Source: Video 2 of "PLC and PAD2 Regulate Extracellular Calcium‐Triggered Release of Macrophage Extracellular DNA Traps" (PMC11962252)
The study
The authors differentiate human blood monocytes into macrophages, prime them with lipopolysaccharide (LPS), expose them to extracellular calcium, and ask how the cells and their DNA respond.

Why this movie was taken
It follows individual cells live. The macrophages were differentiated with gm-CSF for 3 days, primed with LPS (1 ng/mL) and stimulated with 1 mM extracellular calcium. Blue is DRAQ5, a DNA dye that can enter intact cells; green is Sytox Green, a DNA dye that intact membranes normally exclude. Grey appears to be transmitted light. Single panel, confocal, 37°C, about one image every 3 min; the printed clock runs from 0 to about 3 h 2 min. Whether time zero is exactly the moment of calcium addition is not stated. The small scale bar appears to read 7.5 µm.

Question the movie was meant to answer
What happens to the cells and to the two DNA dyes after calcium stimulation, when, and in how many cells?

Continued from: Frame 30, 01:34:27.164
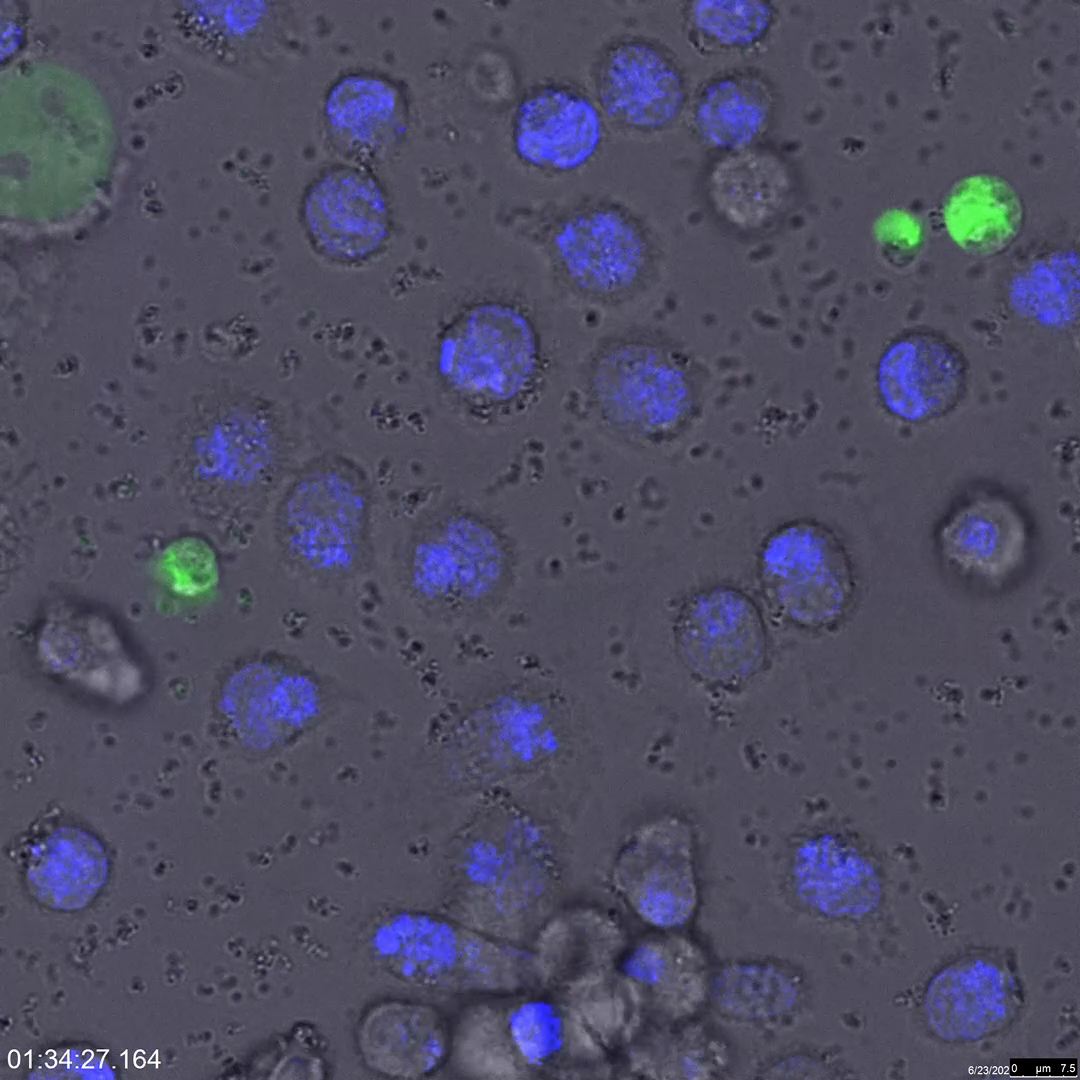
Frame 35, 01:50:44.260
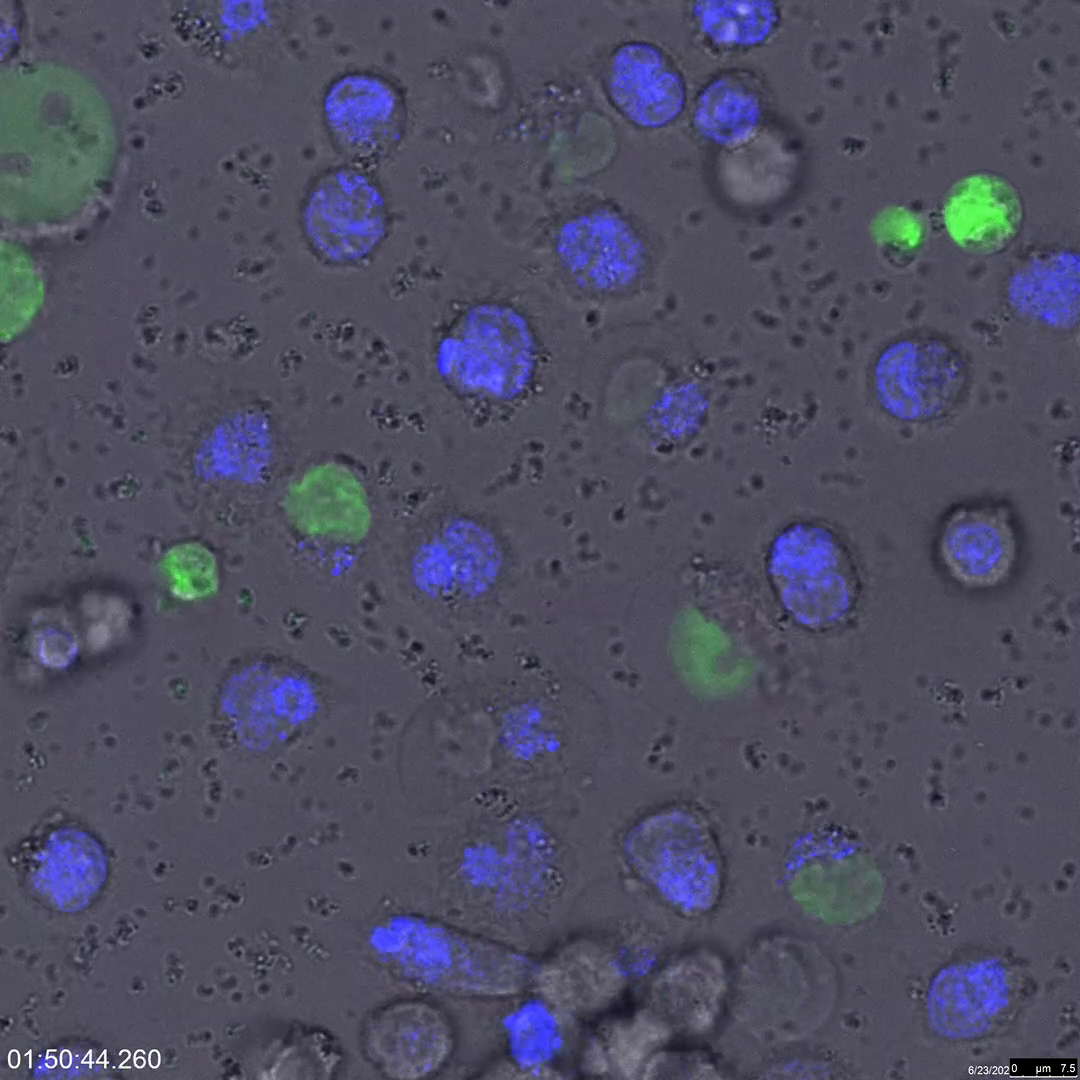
The macrophages have entered a wave of asynchronous lysis: six more become Sytox-positive, starting with the left-edge ghost at about 98 minutes, while many neighbours remain intact. In the lower cell of the central-right pair, DRAQ5 fades and the body turns ghostly by 98 minutes, with Sytox appearing at 101; the cell right of the left corpse follows at 104 and 107. This repeated order restores my earlier view that DRAQ5 loss can precede Sytox entry, although lifting can mimic it.

Sytox fills rounded, probably nuclear areas beside surviving DRAQ5 puncta. The puncta therefore probably mark cytoplasmic compartments, possibly lysosomes, and their loss may reflect compartment rupture or dye redistribution. Two swollen ghosts, above and right of the lower clump, still lack visible Sytox and may be next.

Pyroptosis fits this swelling, but gasdermin D is untested. The DNA does not stay compact: in the lower cell of the central-right pair its Sytox area doubles within ten minutes of entry, so chromatin loosens as the dye arrives. No cast-out strands appear in this optical plane. The contracted cell near the left corpse separates into two rounded lobes, still excluding Sytox.

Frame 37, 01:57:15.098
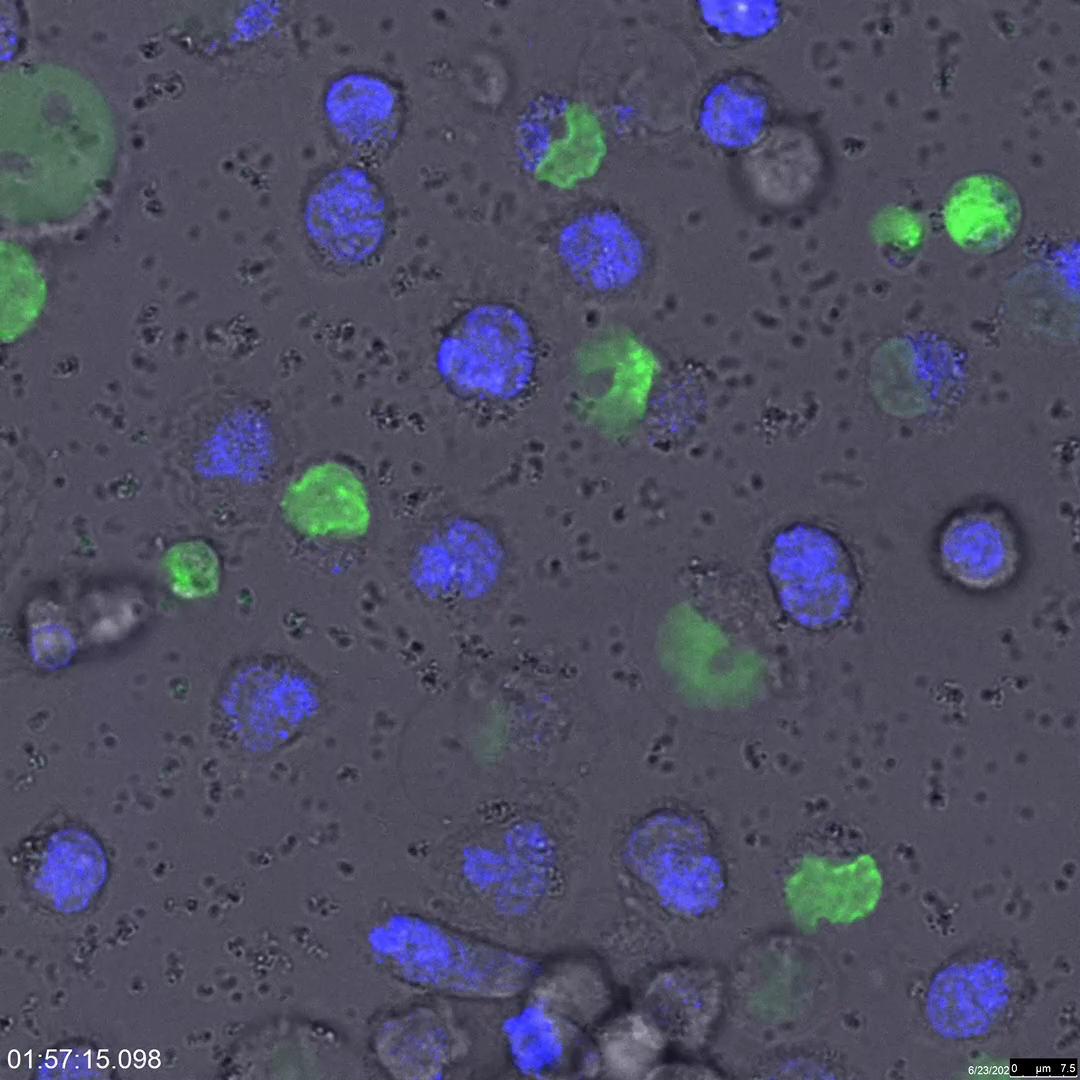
Lysis is spreading through the macrophages cell by cell. Both ghosts predicted earlier, above and right of the lower clump, become faintly Sytox-positive by 114 minutes, and two more follow by 117 minutes, at the upper right and right edge; a faint signal at the bottom edge may be another.

The upper-right macrophage, above the raised one, shows the order well. It is compact and DRAQ5-rich at 111 minutes; by 114 a rounded, probably nuclear area has lost DRAQ5, and by 117 Sytox enters it. Its DRAQ5 puncta persist, whereas in cells that lysed earlier they have largely faded. This suggests that nuclear DRAQ5 goes first and the cytoplasmic compartments empty later, though undetected Sytox could already be displacing DRAQ5. A macrophage at the top, intact at 114, is now a Sytox-negative ghost, probably next.

DNA fates differ: the top-centre and lower-right nuclei brighten with lobed edges, while DNA in the central cell spreads around a dark gap, consistent with nuclear rupture. No long extracellular strands appear, and many neighbours remain intact.

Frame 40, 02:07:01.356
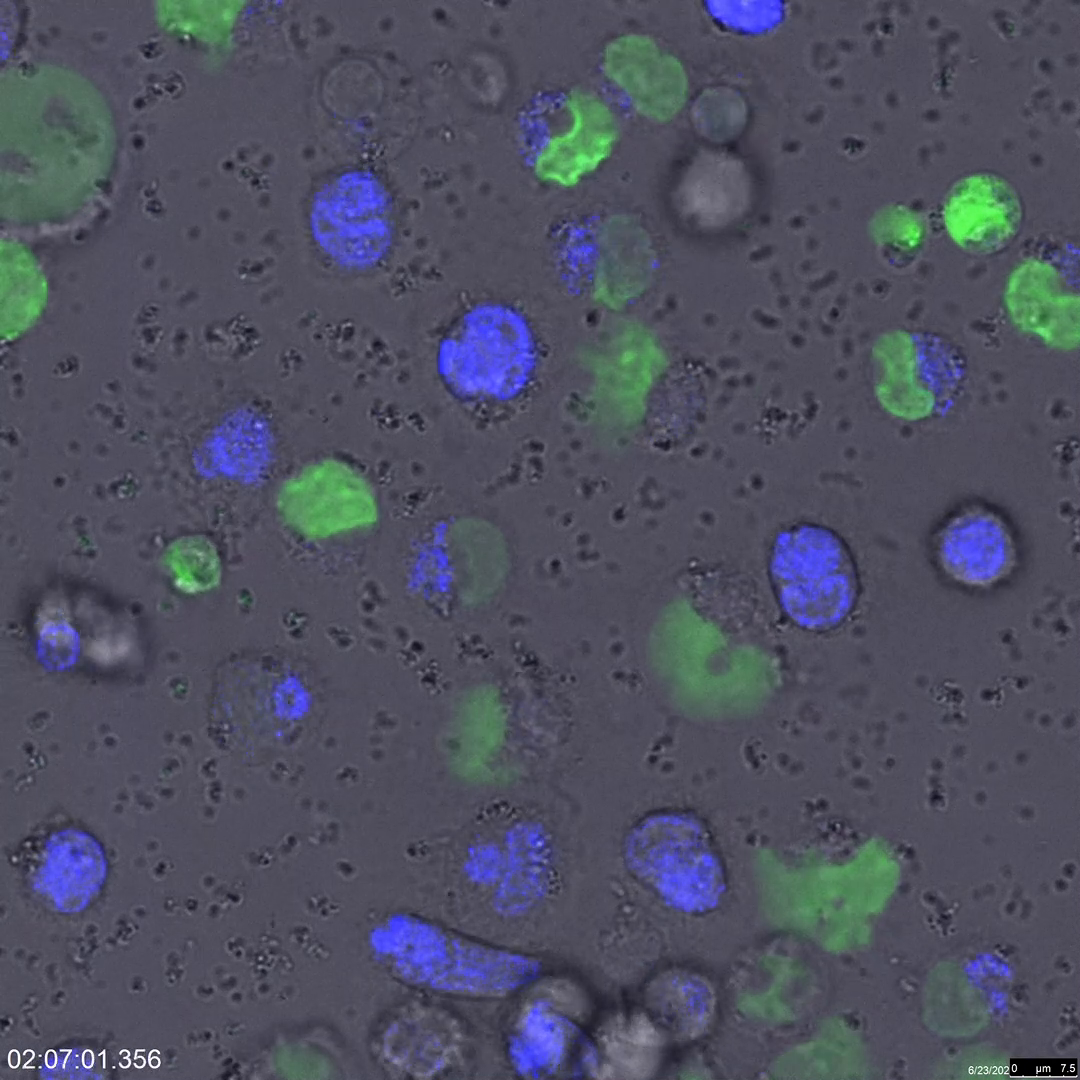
Lysis is accelerating but remains asynchronous: about seven more macrophages take up Sytox in ten minutes, including the ghost at the top predicted earlier, while roughly fifteen still exclude it.

Several cells now repeat the same sequence. In the cell between the left corpse and the central-right pair, the nuclear half swells and loses DRAQ5 over about six minutes, looks nearly empty at 124 minutes, then shows faint Sytox at 127; a cell above and right of the large upper-central one follows at a similar pace. DRAQ5 puncta persist alongside, supporting nuclear loss before emptying of cytoplasmic compartments. Ion and water entry through early membrane damage could loosen DRAQ5 binding before enough Sytox accumulates to see, though dye displacement remains possible.

In the upper-right cell, Sytox brightens as the nucleus changes from a smooth disc to a bean shape. Elsewhere containment fails: between about 120 and 124 minutes the lower-right cell's DNA spreads into a broad, ragged sheet, probably after nuclear rupture. Such local spread could resemble an extracellular trap, but no long strands appear. The upper cell of the upper-left pair has become a ghost, and the lower-left-central cell has lost DRAQ5 from its nuclear half; both are probably next.

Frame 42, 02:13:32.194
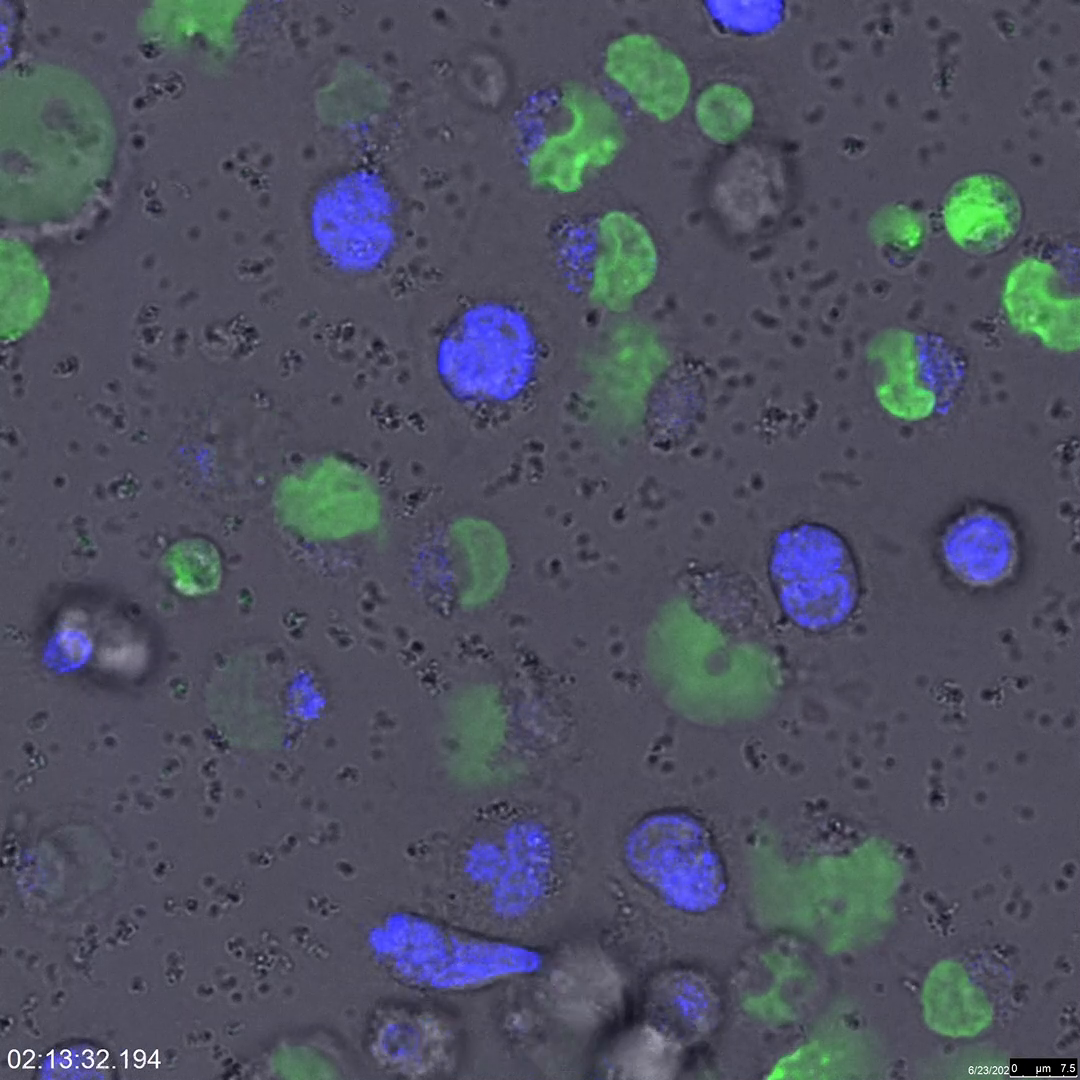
The macrophages keep lysing one by one. The upper cell of the upper-left pair and the lower-left-central cell, both predicted earlier, now take up faint Sytox. A small round cell at the top also becomes clearly permeable, while about ten neighbours remain intact.

The final collapse can be faster than I described. The left-central macrophage, above the left corpse, shows a round, DRAQ5-rimmed nucleus beside its puncta at 130 minutes; by 133 nearly all DRAQ5 is gone and Sytox is not yet evident. The cell at the lower-left edge, intact at 130, is a ghost by 133, with at most a trace of Sytox. Here nuclear and punctate DRAQ5 vanish within one interval, so my nucleus-first order is not universal; compartment rupture may sometimes coincide with membrane failure.

In recently lysed cells, Sytox brightens progressively as nuclei become sharper bean or crescent shapes, consistent with continued dye entry. The top-centre nucleus instead spreads raggedly, its Sytox area growing by about a quarter, suggesting its envelope is yielding. In the lower clump, a DRAQ5-rich cell also loses its signal within one interval, leaving a pale area beside a blurred body; the same collapse is likelier than lifting, though Sytox is not yet clear there.

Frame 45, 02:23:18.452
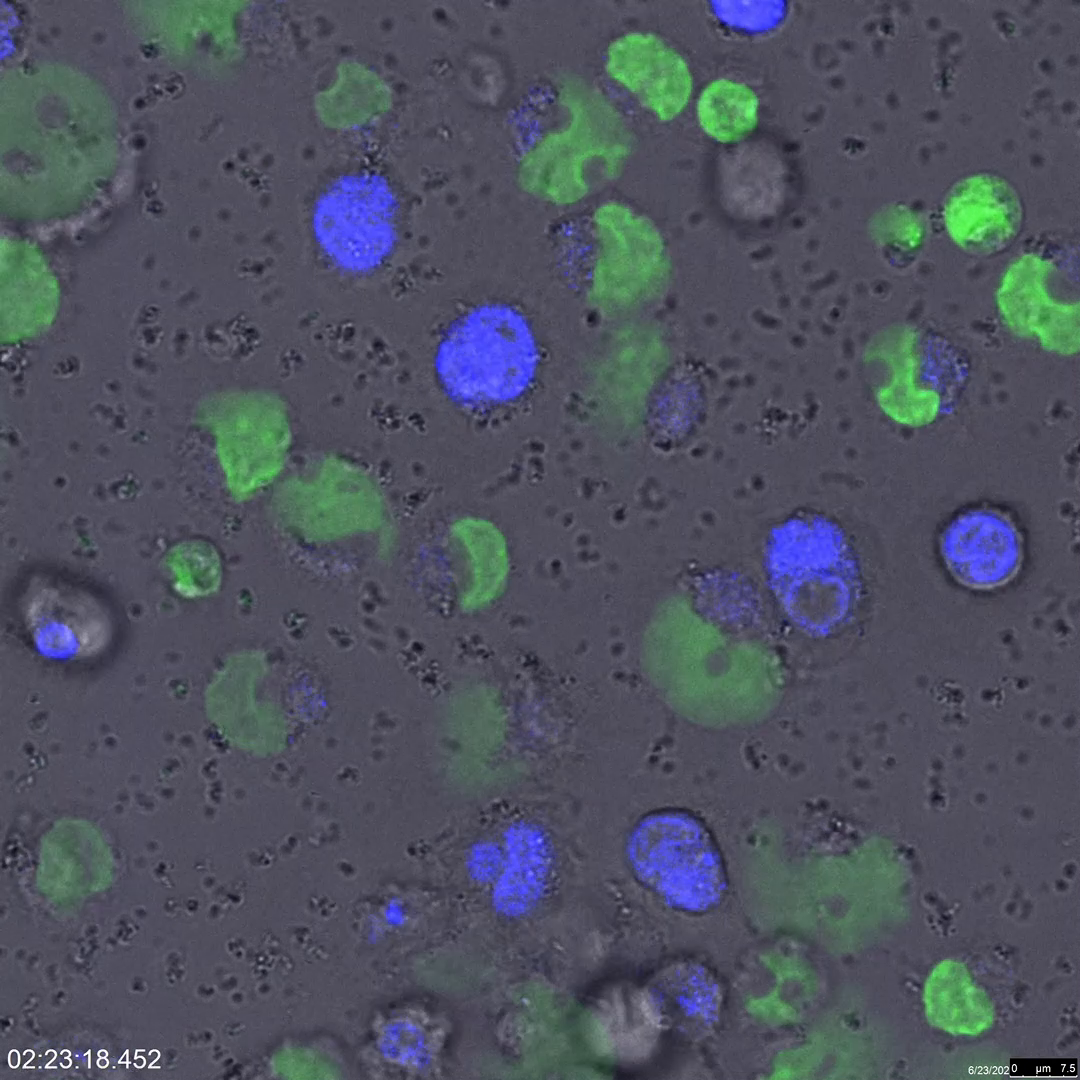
The macrophages continue to lyse individually, but fewer cross the threshold than in the 117-127 minute burst. The left-central ghost becomes Sytox-positive by 137 minutes and brightens, confirming that its abrupt DRAQ5 loss preceded visible permeability.

The long, spread macrophage in the lower clump loses most of its DRAQ5 by 137 minutes; only a small remnant persists, and faint Sytox appears nearby by 143, so active spreading does not protect against death. Sytox also fills the place deeper in the clump where the DRAQ5-rich cell vanished, showing that it lysed. In the upper cell of the central-right pair, DRAQ5 clears from a rounded, probably nuclear area between 140 and 143 minutes, leaving a rim and bright puncta while Sytox stays out. It is probably next, and again fits the nucleus-first order.

About ten neighbours remain Sytox-negative, and they are changing too: DRAQ5 in five of the clearest has risen 1.6 to 2.2-fold since 111 minutes. They may be taking up dye freed by dead neighbours, or their chromatin or membranes may be altering before lysis.

Already permeable cells brighten. The lower-left-central one's puncta dim but do not vanish, and two upper-central nuclei broaden, suggesting continued chromatin loosening rather than cast-out strands.

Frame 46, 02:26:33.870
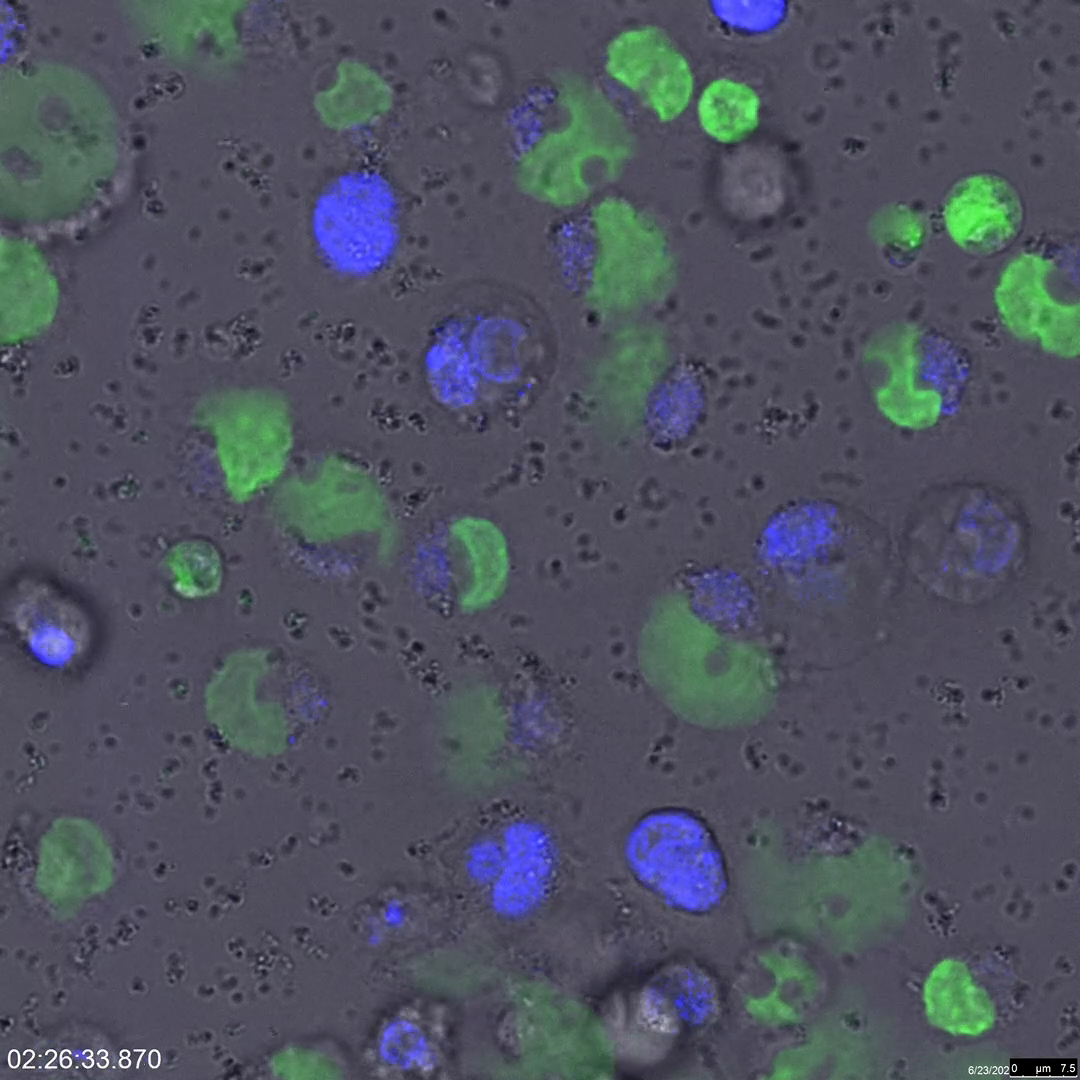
Three macrophages balloon within one three-minute interval, showing the swelling step before Sytox entry more clearly than before. The large upper-central cell, the rounded right-hand cell and the upper cell of the central-right pair go from dense to pale, inside thin, widened outlines. This fits water influx through membrane pores and dilution of the cytoplasm. In mouse macrophages, pyroptotic swelling likewise starts about 13 minutes before Sytox entry (PMC6294780), but gasdermin D remains a guess here.

None shows clear Sytox yet. In the upper-central cell, the DRAQ5-filled body resolves into a hollow nucleus with a DRAQ5 rim beside a punctate cluster. The central-right cell, predicted earlier, loses its nuclear rim, leaving only a faint haze but keeping its puncta. The right-hand cell dims almost everywhere, so the order still varies.

Puncta brighten in several already lysed cells at the same moment. Grains on the substrate stay as sharp as before, so focus is an unlikely cause; the puncta are more probably binding DRAQ5 released by the three collapsing cells. This weakens my view that fading puncta mean emptied compartments. The remaining intact macrophages barely change.

